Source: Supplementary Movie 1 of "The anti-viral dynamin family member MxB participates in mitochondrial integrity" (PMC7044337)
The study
MxB is a large GTPase of the dynamin family, known for interferon-induced resistance to viruses and previously reported at nuclear pores. The authors study where MxB is found in cultured human liver-derived and other cells, and what happens when its level or GTPase activity is altered.

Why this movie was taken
Staining of fixed cells gives only single time points, so the authors filmed tagged MxB in live cells. A Hep3B cell (human hepatocellular carcinoma line) was transfected to express MxB fused to the red fluorescent protein mCherry. No interferon treatment is mentioned for this movie. It is one greyscale panel; brightness reports the tagged MxB, and no organelle marker is shown. Imaging was on a Zeiss AxioObserver fluorescence microscope at 37 °C and 5% CO2, one frame every 5 min, 200 frames. The printed clock runs from 0.00 to 16.58 h. No scale is given for the movie.

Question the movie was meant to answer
How is tagged MxB distributed inside a living cell, and does that distribution stay the same or change over many hours?

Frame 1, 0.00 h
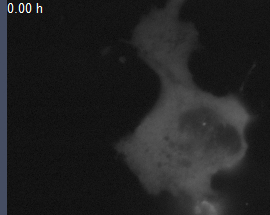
This Hep3B liver carcinoma cell is making MxB-mCherry from a transfected gene, so the fusion protein is present without the interferon signal that normally induces MxB. MxB is a dynamin-family GTPase: from other work, its stalks pair it into dimers that can build larger assemblies, its GTPase domain binds and hydrolyses GTP, and its N-terminal region helps target it to the nuclear envelope, where it has been reported at nuclear pores. A protein like this can be dissolved in cytosol, docked on a structure or gathered into assemblies, and filming one cell for hours tests whether it moves between these states.

At the start, most of the tagged MxB looks dispersed: it fills the cell body and its broad extension smoothly, much as a soluble protein would. It is depleted from a large, lobed area that is probably the nucleus, or two adjacent nuclei, and no bright rim marks the envelope, although a weak pore-bound pool could be hidden by cytosolic signal in widefield. Small dim patches beside the nucleus are probably organelles or droplets that exclude the protein. One compact bright punctum lies within or over the nuclear area; it could be a first MxB assembly, but a single frame cannot tell.

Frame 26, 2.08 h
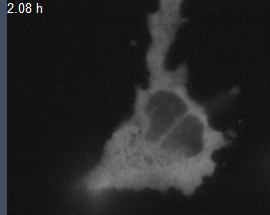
Over these two hours MxB-mCherry stays mostly dispersed in the cytosol while its signal rises steadily. Signal summed over the visible cell grows by about a quarter, so continued synthesis from the transfected gene probably contributes; the cell is also drawing in and its long extension narrows, so thicker cytoplasm adds to the local brightness. If concentration is rising, it has not yet driven visible assembly through the cytosol.

The lone punctum stays bright to about 1.2 h, then loses most of its contrast within one 5-minute frame. From about 1.3 h a much fainter point remains, in the same place beside the streaks over that nucleus. The structure therefore probably left focus or lost part of its MxB rather than vanishing, and it did not act as a seed for growth here. MxB remains depleted from the nuclear area, which now resolves into two compartments divided by a thin strip of MxB-containing cytoplasm: two nuclei pressed together, or one deeply cleft nucleus. The short faint streaks are probably envelope folds holding cytosol or envelope-bound MxB. There is still no distinct bright rim. The bright material at the lower cell edge shifts and blurs, and may be a neighbouring cell or debris.

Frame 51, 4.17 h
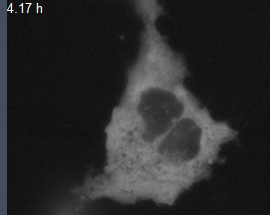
MxB-mCherry is still mainly a dispersed cytosolic protein at 4.17 h. Its signal is modestly higher, consistent with continued synthesis, although cell thickness and focus also vary. One tiny bright point has appeared in the cytoplasm beside the nuclei; it may be an MxB assembly, but it must persist or grow to count as one.

The cell remodels while MxB stays soluble. From about 2.75 h, the base of the long extension spreads into a broad wedge while its outer part pinches to a narrow neck, probably through actin-driven protrusion and contraction. MxB simply fills the new shape. Faint dark lines around 3.2–3.5 h may be actin bundles excluding it, or surface folds. The round MxB-free spots beside the nuclei are now clearer and more numerous, probably lipid droplets or vacuoles.

The strip between the nuclear compartments has widened, favouring two nuclei. The streaks over them keep their places, supporting stable envelope folds; there is still no bright rim.

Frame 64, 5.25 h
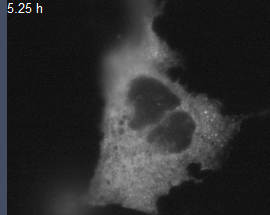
MxB-mCherry is starting to leave its purely dispersed state. Up to about 4.9 h the cytosol is mostly smooth or finely mottled; fine bright puncta then appear at 5.08 h in the spreading margin beside the nuclei, and by 5.25 h they are brighter there and present at the base of the extension. Several puncta emerging within minutes fit concentration-dependent assembly of MxB, probably through its stalks, though binding to vesicles or other membranes is possible. They are clearest where the cell looks thin and flat, so reduced out-of-focus haze could exaggerate the onset. Most MxB remains dispersed.

The cell is also repolarising: it sends out thin processes from about 4.67 h, broadens the margin behind them and withdraws its opposite lower corner, probably through actin protrusion and myosin contraction. The earlier point beside the nuclei recurs until about 4.9 h without growing, so it was not an obvious seed. The nuclei keep their streaks, without a bright rim.

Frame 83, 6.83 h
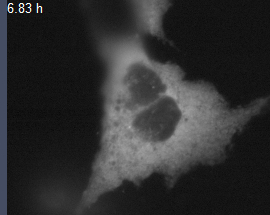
MxB-mCherry returns to an almost wholly dispersed state, so the puncta at 5.25 h were not the start of lasting assembly, as my last note suggested. They first brighten and spread: at 5.33–5.42 h they dot the lateral margin, the base of the extension and the broad droplet-rich cytoplasm down to the lower corner. The margin loses them by 5.50 h; those in the lower cytoplasm last longest and are gone by 5.75 h, although that region is still there. Such a wave of about 40 minutes could be small MxB assemblies that form and dissolve, or transient binding to membranes. A focus shift may contribute, because the cell edge softens and a point over the upper nucleus brightens as the puncta go. A point beside the lower nucleus recurs from 5.75 h without clear growth.

The cell continues to repolarise: its thin lateral process widens into a tapered arm, the lower corner narrows to a tail, and the link to the upper extension thins until a gap opens by 6.58 h. Actin protrusion and myosin contraction probably drive this. MxB fills the new shape, still without a bright nuclear rim.

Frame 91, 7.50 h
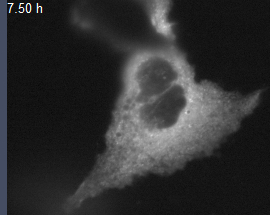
MxB-mCherry is mostly still dispersed, but it is becoming granular again, this time around the nuclei. From about 7.17 h the cytoplasm on the droplet-rich side of the nuclei turns coarser. By 7.42–7.50 h fine bright puncta surround both nuclei and speckle the central cytoplasm. The earlier wave began in the thin margin and came with a softening of the cell edge; these puncta lie in thicker perinuclear cytoplasm and build up over several frames, which better fits many small MxB assemblies, or MxB binding to vesicles, mitochondria or other membranes. Sharper focus or denser cytoplasm could contribute, and the puncta must persist to count as a lasting change.

One point over the upper nucleus stays throughout and moves with it without growing, so it is probably attached at or near the envelope. There is still no continuous bright rim.

The cell keeps reshaping, probably by actomyosin contraction: the upper end rounds up as its out-of-focus process thins, the lateral arm shortens, and the lower margin smooths toward a longer tail. The gap to the upper extension narrows, though contact may be only overlap.

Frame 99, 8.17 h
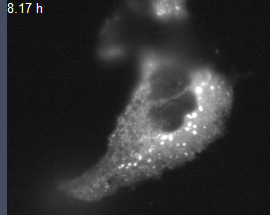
MxB-mCherry now changes state: part of the dispersed pool gathers into discrete, growing bodies. Fine puncta at 7.58 h give way to distinct ones beside the nuclei by 7.75 h; these then brighten and enlarge, forming a chain from the perinuclear cytoplasm toward the tail by 8.17 h. Unlike the earlier flickering clusters, several persist and grow, including the largest, beside the cleft between the nuclei. The dispersed signal between bodies below the nuclei falls by about a sixth as they grow, which fits nucleation followed by recruitment of soluble MxB, probably with some merging. In other work on Hep3B and Huh7 cells, the related MxA forms membraneless, gel-like condensates that fuse [PMC9655878]. MxB gathering on membranes is equally possible: in this study's other movies, with mitochondria labelled, MxB spots come to lie on or beside mitochondria, which are unlabelled here.

Puncta also appear in the upper extension, while the droplet-rich side stays mostly finely granular. The lower nucleus becomes notched beside the clustered bodies, perhaps through crowding or cell contraction. Meanwhile the lateral arm withdraws into a rounded margin. The point over the upper nucleus has not grown, and no bright nuclear rim appears.

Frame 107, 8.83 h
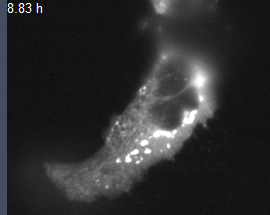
MxB-mCherry is consolidating into fewer, larger bodies. Neighbouring puncta along the lower nucleus close up and join by about 8.4 h, and by 8.83 h they form an elongated band and a lumpy mass in the nuclear notch. The chain toward the tail also becomes fewer, bigger bodies, while fine puncta around it largely disappear. The dispersed signal between the bodies holds roughly level, so merging of material already assembled, with loss of fine puncta to the larger bodies, probably contributes more now than fresh recruitment; cell contraction could mask some depletion. The large masses stay irregular rather than rounding up, suggesting viscous or gel-like material, or clustered bodies that widefield cannot separate; MxB on aggregated membranes, such as clustered mitochondria, also remains possible.

On the droplet-rich side, small puncta encircle a few MxB-free spots, perhaps bound to their surfaces or squeezed between them.

The cell withdraws its lateral side, leaving spiky projections, and spreads its tail into a broad fan, so that "tail" may now be a leading edge. The body at the nuclear cleft blurs as the cell there probably thickens. No bright nuclear rim appears.

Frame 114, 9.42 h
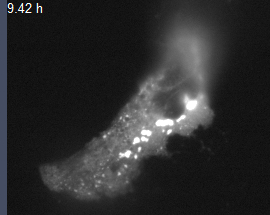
MxB-mCherry bodies are now long-lived: the main ones keep their order along the lower nucleus and toward the fan for over half an hour while the cell deforms around them. Their growth has slowed, and they mostly compact. The perinuclear band draws into a smooth rod, neighbours close up into lobed pairs, and part of the notch mass becomes an oval body with a blurred lobe beside it. Slow coalescence of viscous material would look like this, though bodies may only be touching or tethered to membranes.

Fine puncta spread through the fan from about 8.92 h, and some are brighter by 9.42 h. MxB probably still assembles at new sites, although the fan's thinness makes puncta easier to see.

The cell's upper end blurs and covers the upper nucleus, probably by thickening or lifting off the substrate. The upper extension is gone by 9.17 h, withdrawn or out of focus. The lateral margin retracts into a deep bay, leaving thin retraction fibres. No bright nuclear rim appears.

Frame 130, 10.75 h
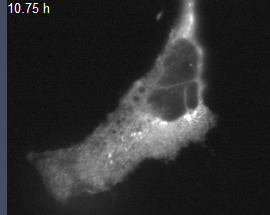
MxB-mCherry goes back into the dispersed state: the large bodies that looked long-lived dissolve within about 40 minutes. Until about 10.1 h they persist, pressed along the lower nucleus, while fine puncta brighten and some ring the MxB-free droplets. The fine puncta are largely gone by 10.4 h. The large bodies then turn ragged and break into small pieces, leaving only patches by 10.75 h. The cytosol below the nuclei brightens meanwhile by roughly half, and detail over the nuclei sharpens, so release of MxB explains this better than degradation or focus loss. Irreversible aggregates are unlikely. Condensates of the related MxA vanish within 1–3 minutes of hypotonic shock [PMC9655878]; this slower loss fits a gradual change better, perhaps in GTP turnover or phosphorylation, though the movie does not identify the trigger.

The upper nucleus and extension return to view, so the upper end had probably lifted. The MxB-filled notch in the lower nucleus narrows from 9.5 h into a thin line by about 9.9 h, setting apart a narrow lateral compartment: probably a deep nuclear fold or a third lobe. An MxB-poor patch shows in the fan from 9.5 to about 10.25 h, probably thin cytoplasm or a vacuole. The bay fills as the margin spreads. No distinct bright rim is evident.

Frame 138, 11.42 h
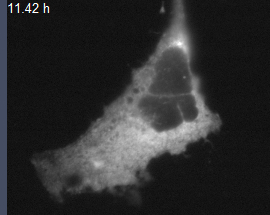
MxB-mCherry completes its return to the dispersed state. The last fragments beside the lower nucleus and toward the fan fade between 10.75 and about 11.0 h, leaving a bright, finely mottled cytosol whose texture probably reflects organelles excluding soluble MxB. No central bodies reform at their old sites over the next 25 minutes, so expression and high overall signal alone do not keep MxB assembled; some other condition must shift the balance. A blurred bright patch near the fan at 11.42 h could be new assembly or locally thicker cytoplasm. The point over the upper nucleus outlasts the dissolution, suggesting a separate, stable structure.

The line in the lower nucleus now ends well short of the cleft, with the dark areas joined above it, favouring a deep fold over a separate third compartment. The upper nucleus tapers toward the extension, probably under cytoskeletal tension. From 10.83 h a large MxB-free area opens again in the fan, as one did before 10.25 h, perhaps a vacuole or thinned region, while blurred protrusions at the lower margin by 11.42 h suggest ruffling. No distinct bright rim appears.

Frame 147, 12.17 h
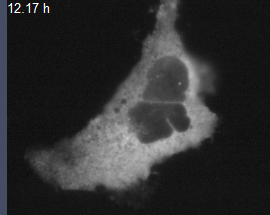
MxB-mCherry stays dispersed, now for more than an hour after its large bodies dissolved. The cytosol keeps a bright, fine mottle, and no bodies reform along the lower nucleus or toward the fan, so the condition that favours assembly has not returned. The bright patch near the fan was gone by 11.67 h, so it was probably a thick fold or ruffle rather than lasting assembly. A tiny bright point near the lower nucleus at 12.17 h is too new to interpret. The point over the upper nucleus persists.

The MxB-free area in the fan becomes a rounded gap at 11.67 h and is gone by 11.83 h, fitting a thin region that refilled or a short-lived vacuole. Around the upper nucleus, the extension's base broadens and cytoplasm fills the lateral flank, sending out a blurred protrusion by 12.17 h. The nucleus rounds up as it does so, probably because squeezing or tension on it eases. The bright band on that flank is broad and one-sided, so it reflects thick cytoplasm better than envelope-bound MxB.

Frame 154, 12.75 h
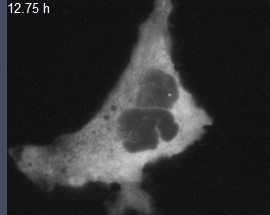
MxB-mCherry stays dispersed through a further half hour of strong cell deformation, so change of shape alone does not trigger assembly. No bodies reform at the old sites. The tiny point near the lower nucleus at 12.17 h does not persist, while the one over the upper nucleus stays and keeps its place on it.

The cell withdraws the blurred protrusion beside the upper nucleus by 12.50 h, and the bright band there shrinks to a thin strip of cytoplasm. This supports thick cytoplasm, rather than envelope-bound MxB, as its source. Cytoplasm thickens instead beside the internuclear cleft and the upper nucleus narrows again, probably squeezed by actomyosin contraction. Its weaker contrast suggests more cytoplasm above or below it, rather than MxB import.

In the lower nucleus, the fold's mouth opens into a wider, cytoplasm-filled notch, supporting a deep envelope invagination. The fan advances outward, and the lower margin's faint ruffle grows into a process from 12.50 h, probably by actin-driven protrusion. MxB fills both.

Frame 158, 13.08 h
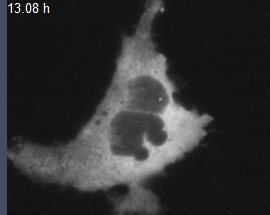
MxB-mCherry stays dispersed while the lower nucleus changes shape. Its corner facing the fold swells from a slight bulge at 12.83 h into a rounded, narrow-necked lobe by 13.00 h, and the notch beside it widens as cytoplasm fills it. Contractile pressure probably pushes nuclear contents out where the lamina is weak or already folded, though the envelope could instead be pulled or indented around the neck. The new lobe remains as MxB-poor as the rest of the nucleus, so the envelope probably still holds the fusion protein out, with no sign of a large rupture. No bright rim marks the lobe.

The cell fills the bay beneath this nucleus and frays its lateral margin into spikes, while the upper extension narrows to a neck, probably through actin protrusion and myosin contraction. Both nuclei shift toward the fan side with the cytoplasm. Tiny points in the fan and a brighter one at the extension at 13.08 h are too new to call renewed assembly; the point over the upper nucleus persists.

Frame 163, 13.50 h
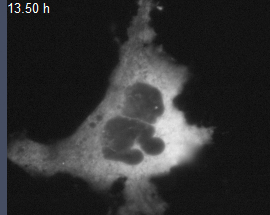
MxB-mCherry stays dispersed while the lower nucleus becomes more deeply lobed. The lobe beside the fold's mouth loses its narrow neck and lengthens into a blunt finger by 13.42–13.50 h, as the MxB-filled notch cuts in behind it. Across the notch, the neighbouring lobe rounds up on a tightening neck. Deepening of the notch around both lobes supports envelope indentation or pulling, probably by cytoskeletal forces, at least as well as the pressure-driven bulging I favoured earlier. Both lobes stay MxB-poor, with no sign of major leakage.

The cytoplasm lateral to the nuclei brightens smoothly behind a blurred edge, so the cell is probably thickening there rather than assembling MxB. A protrusion grows beside the upper nucleus from 13.17 h, the fan's lower margin draws in, and both nuclei continue shifting toward the fan.

One tiny point in the fan persists without growing, so renewed assembly remains unconvincing. The point by the extension stays behind as the extension shifts, so it is probably a shed remnant or debris.

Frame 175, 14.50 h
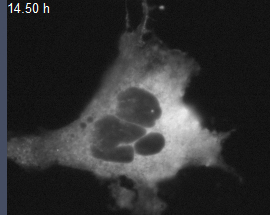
The lower nucleus appears to pinch off a lobe while most MxB-mCherry stays dispersed. The lateral lobe, across the notch from the blunt finger, rounds up as its neck thins through 14.17 h, and by 14.33 h a strip of MxB-containing cytoplasm runs between it and the nucleus. It covers about a quarter of the lower nucleus's projected area. The finger stays joined to the main nucleus, and the notch beside it collapses to a narrow line. The main nucleus shifts toward the fan while the lobe lags, so cytoskeletal pulling probably stretched the neck as cytoplasm cut in; in other cells, excess actomyosin contractility can fragment nuclei [PMC5527285]. This may be a nuclear fragment, though a thin bridge could remain out of focus. The lobe stays MxB-poor, giving no sign of a large envelope rupture. Its bright borders look like squeezed cytoplasm rather than a distinct MxB rim.

Fine puncta speckle the fan more clearly by 14.50 h, perhaps an early return of assembly or MxB on vesicles; none appear around the nuclei, and the fan is thin.

The cell withdraws its upper extension, leaving thin retraction fibres, and spreads its lateral flank into a spiked margin.

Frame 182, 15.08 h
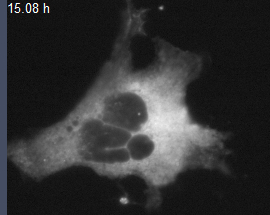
MxB-mCherry stays dispersed, and the nuclear lobe now behaves as a separate body. From 14.50 to 15.08 h the lobe relaxes from oval to nearly round, with MxB-containing cytoplasm still visible between it and the lower nucleus. This suggests that tension along the old neck has eased and supports pinching off, although an out-of-focus bridge remains possible. The lobe is still MxB-poor, so its envelope probably remains a barrier. It moves toward the fan with both nuclei, perhaps carried by the same cytoskeleton. No distinct bright rim appears.

The fan's fine puncta do not spread or enlarge, and only a few points remain clear, so they were not an early return of widespread assembly.

The cell opens a deep bay above the upper nucleus, while one flank extends along the old retraction fibres. Its thick lateral cytoplasm spreads into a thin, ruffled margin. Below, part of a process collapses by 14.58 h into a bright, tethered remnant, whose brightness probably reflects compacted cytoplasm rather than MxB assembly.

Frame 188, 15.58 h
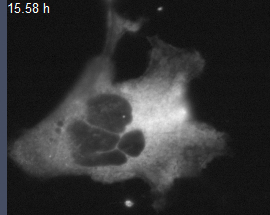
MxB-mCherry stays dispersed, now more than four hours after the large bodies dissolved, while the cell pulls against its nuclei. A few fan puncta persist without growing, and brief bright spots in the lateral margin are gone by 15.58 h, so neither marks renewed assembly.

The detached-looking lobe changes from nearly round to a teardrop pointing at the mouth of the lower nucleus's fold. It does so as all the nuclear bodies move toward the fan, so a thin bridge or cytoskeletal link may be dragging it, and my idea that tension had eased held only briefly. A strip of MxB-containing cytoplasm still separates it from the nucleus, but complete pinching off remains unproven. The lobe stays MxB-poor, and no distinct bright rim appears.

The bay above the upper nucleus deepens as the extension thins to a stalk, probably by contraction. The cell broadens its fan and fills in its spiked lateral margin, probably by actin-driven spreading. The concave edge between the lateral flanks brightens smoothly, suggesting thickened cytoplasm rather than MxB assembly.

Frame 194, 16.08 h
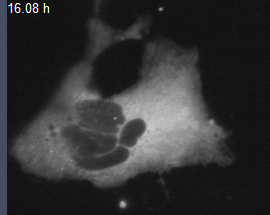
MxB-mCherry remains dispersed while the cell spreads its thick lateral cytoplasm into a flatter sheet. The bright zone between the two flanks fades between 15.75 and 16.00 h as the concave edge fills outward and neighbouring thin areas brighten. Such smooth evening-out fits redistribution of soluble MxB with cytoplasm and supports thickness, not assembly, as its source. The few fan puncta stay small.

The detached-looking lobe stretches from a teardrop into a bean by 15.83 h, its far end extending away from the fold, then becomes blunter at both ends. The upper nucleus shifts toward the fan while the lobe lags, so local cytoplasmic or cytoskeletal forces probably reshape it; pull through a bridge at the fold is not enough to explain the new direction. It remains MxB-poor. Small notches sharpen in the upper nucleus beside it, and the deepening bay reaches that nucleus's flattened upper edge, perhaps pressing on it.

The cell also withdraws its lower process by 15.83 h, leaving a thin retraction fibre.

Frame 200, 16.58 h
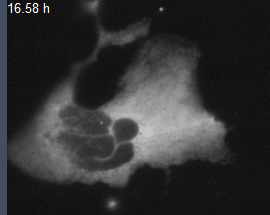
MxB-mCherry ends the movie dispersed, about 5.5 hours after its large bodies dissolved. In this cell, assembly was a reversible episode: bodies grew from about 7.5 h, lasted past 10 h and were gone by about 11 h. Continued expression did not bring them back, and the trigger remains unknown. The fan's last puncta fade, but its droplets blur too, so thickening or focus may hide them. The point over the upper nucleus persists, apparently separate from that cycle.

The detached-looking lobe rounds from a bean through a teardrop by 16.25 h to nearly round, as if the stretching force eases. It stays MxB-poor and tapers toward the fold's mouth, so a bridge remains possible. The lower nucleus's finger bends up beside it and becomes briefly notched, while the deepening bay flattens the upper nucleus. The cell thins its upper extension to a strand, probably by contraction. No distinct MxB rim separates from squeezed cytoplasm, though widefield could hide a weak pore-bound pool.

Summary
This Hep3B cell makes MxB-mCherry from a transfected gene. The fusion protein fills the cytosol and is largely kept out of the nuclei, while its overall signal about doubles, probably through continued synthesis, with cell thickness contributing. MxB switches reversibly between dispersed and assembled states. Fine puncta flicker at about 5.1–5.75 h, first in the thin margin, then across the lower cytoplasm, and appear around the nuclei by 7.50 h. From 7.75 h some grow into bodies beside the lower nucleus and toward the tail. They consolidate by 8.83 h and persist past 10 h, then break up and are gone by about 11.0 h. The dispersed signal below the nuclei falls by about a third from about 7 h to 9.75 h and recovers as the bodies go. Recruitment of soluble MxB and merging probably build them; release of MxB probably ends them. No large bodies return by 16.58 h.

Meanwhile, the cell repeatedly extends and withdraws its margins, probably through actin protrusion and myosin contraction. Its lower nucleus is notched beside the bodies by 8.17 h; the notch narrows to a deep fold by about 9.9 h. At 13 h the nucleus bulges on one side of the fold, and by 14.33 h it appears to shed the lobe on the other side.

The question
The movie answers this partly. MxB's distribution clearly changes: it is mostly dispersed in the cytosol at 0.00 h, granular around the nuclei at 7.50 h, gathered into large cytoplasmic bodies from 8.17 to 10.08 h, and dispersed again at 11.42 and 16.58 h. Assembly is therefore a reversible episode here, neither a fixed pattern nor an endpoint of expression. Two other cells filmed in the study, with mitochondria labelled, also gain and then largely lose MxB spots, but over about 8–11 hours; the spots come to lie on or beside mitochondria, so the bodies here may too. No distinct nuclear rim appears, but widefield haze could hide a weak pore-bound pool; in other work, phosphorylation near the N-terminus reduces MxB at the envelope, and an interferon-stimulated phosphatase reverses this [PMC10986937]. The movie does not show what triggers assembly, whether the bodies are condensates or MxB on membranes, or whether untagged, interferon-induced MxB does the same.

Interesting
1. The bodies dissolve within about 40 minutes (10.1–10.75 h) while the overall signal stays high. This is far slower than the 1–3 minutes in which MxA condensates dissolve on hypotonic shock [PMC9655878], so a gradual switch, such as GTP turnover, phosphorylation or release from mitochondria, may set the assembly threshold. I am confident of the dissolution, unsure of the cause. Photobleaching recovery, GTPase mutants and kinase or phosphatase inhibitors, filmed with mitochondrial and volume markers, would test this.

2. The lower nucleus seems to pinch off a lobe that stays MxB-poor. The lobe was set apart by a fold that grew from the notch where MxB bodies had pressed, so the bodies may have helped indent the nucleus, though contraction alone can fragment nuclei [PMC5527285]. I am moderately sure of separation, since a thin bridge could be hidden, and unsure of the link to MxB. Confocal stacks with lamin, DNA and nuclear-import markers, plus myosin inhibition, would test this; untransfected cells would show whether MxB matters.

3. A point over the upper nucleus can be followed from about 1.3 h to the end, except while the nucleus is blurred at about 9.0–9.9 h, and is probably the bright punctum seen at 0.00 h. It outlasts the dissolution and moves with that nucleus. It could be MxB stably anchored at the envelope, a small organelle or a fluorescent remnant; I am sure it persists, not what it is. Nucleoporin, lamin and centrosome markers, with an mCherry-only control, would help identify it.

